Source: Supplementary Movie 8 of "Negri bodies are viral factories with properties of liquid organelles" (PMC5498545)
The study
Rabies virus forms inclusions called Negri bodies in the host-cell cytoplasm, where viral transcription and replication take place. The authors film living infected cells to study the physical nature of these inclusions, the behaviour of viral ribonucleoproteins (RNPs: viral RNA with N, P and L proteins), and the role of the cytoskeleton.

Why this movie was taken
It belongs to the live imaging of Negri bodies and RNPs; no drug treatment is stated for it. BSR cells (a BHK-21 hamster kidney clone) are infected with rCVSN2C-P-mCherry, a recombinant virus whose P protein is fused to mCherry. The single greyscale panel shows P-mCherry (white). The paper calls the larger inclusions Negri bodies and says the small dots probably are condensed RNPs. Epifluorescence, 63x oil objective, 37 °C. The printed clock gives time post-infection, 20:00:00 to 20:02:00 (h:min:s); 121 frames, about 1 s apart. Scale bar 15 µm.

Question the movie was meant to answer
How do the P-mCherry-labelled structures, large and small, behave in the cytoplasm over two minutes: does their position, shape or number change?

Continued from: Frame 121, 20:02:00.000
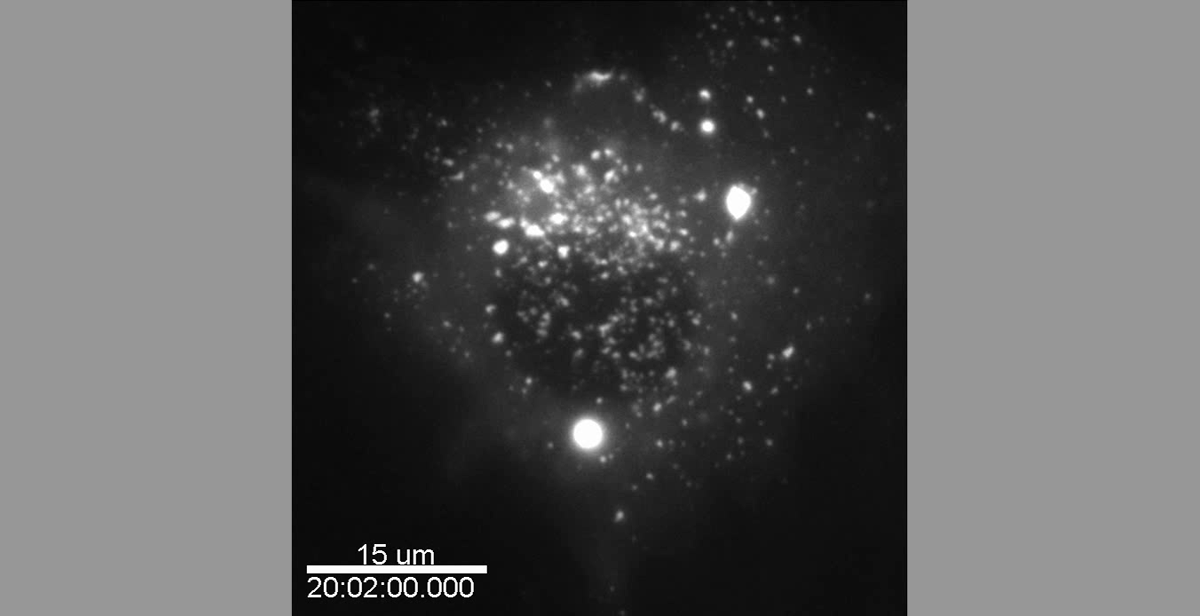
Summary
At 20 h post-infection, rabies virus P protein is divided among Negri bodies, where the virus transcribes and replicates, many small particles that are probably condensed RNPs, and a dilute cytoplasmic pool. Three large bodies persist throughout. The lower one stays round and moves about 0.1 µm net, while the other two drift about 1 µm. Most particles over and beside the nucleus hold their arrangement, typically shifting 0.1 to 0.2 µm in 15 s, as if tethered or caged by crowded cytoplasm.

A minority travel far. In the cell's tapering end two bright particles run at about 1 to 1.5 µm/s: one outward at 0–2 s and back at 21–24 s, the other inbound to the tail at 5–16 s, where it joins a stationary dot from 26 s. Faint particles run along one flank: inward at 31–44 s, outward nearly 30 µm at 50–62 s at 2 to 4 µm/s, and inward then outward again at 73–86 s. Motors on microtubules are the likely cause. For the related vesicular stomatitis virus, about 3% of RNPs showed directed motion and the rest hopped between traps (PMC7326962), much the same division.

The Negri body beside the nucleus starts nearly round, tapers intermittently from about 38 s, lengthens from 77 s, partly recovers by 96 s and is still pointed at 120 s. A soft body that is being pulled or held would behave this way. Irregular clumps nearby bend, compact and regroup.

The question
The movie answers most of it. Position: the large bodies shift only slightly (compare 0 and 120 s), whereas most small particles jiggle and a few run from several to about 30 µm (5–16, 21–24, 50–62, 73–86 s). Shape: the lower body stays round, the smallest stays compact, and the body beside the nucleus changes from nearly round (0, 74 s) to about 1.3 times longer than wide (87, 112, 120 s). Clumps also change shape. Number: three large bodies remain, with no fusion or division. The small particles are too crowded, and pass in and out of focus too often, to count. Deformation supports a soft factory but does not prove liquidity, and particle release or uptake cannot be resolved, although other work reports that RNPs are ejected from Negri bodies and carried along microtubules (PMC9767369).

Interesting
1. Only one Negri body visibly deforms, so the force is probably local: a cytoskeletal tether, flow, attached particles, or a particle about to emerge. I am confident of the shape change but not of its cause. Fast 3D imaging with labelled microtubules, actin and membranes, then nocodazole or latrunculin, would test this.

2. Particles reverse direction on what look like shared paths: a bright one in the tapering end (2 and 21 s) and a faint one on the flank (76–79 s). This suggests opposing motors sharing one RNP cargo. In the paper's nocodazole-treated cell (another cell, filmed at 23.5 h) particles move less and I see no such runs, as expected if microtubules are needed. I am confident of the movement, less so that the faint, fastest particles are RNPs. Faster tracking with labelled microtubules, dynein or kinesin inhibition, and co-labelling of N, L and viral RNA would test it.

3. An elongated P-rich structure beyond the crowded side of the nucleus persists but changes from a bar (0 s) to a curve (30 s) and a beaded row (74 s); dots continue its arc toward the smallest body at 120 s. Viral particles may line a filament, membrane or cell edge. My confidence is low; correlative electron microscopy or a membrane dye could decide.

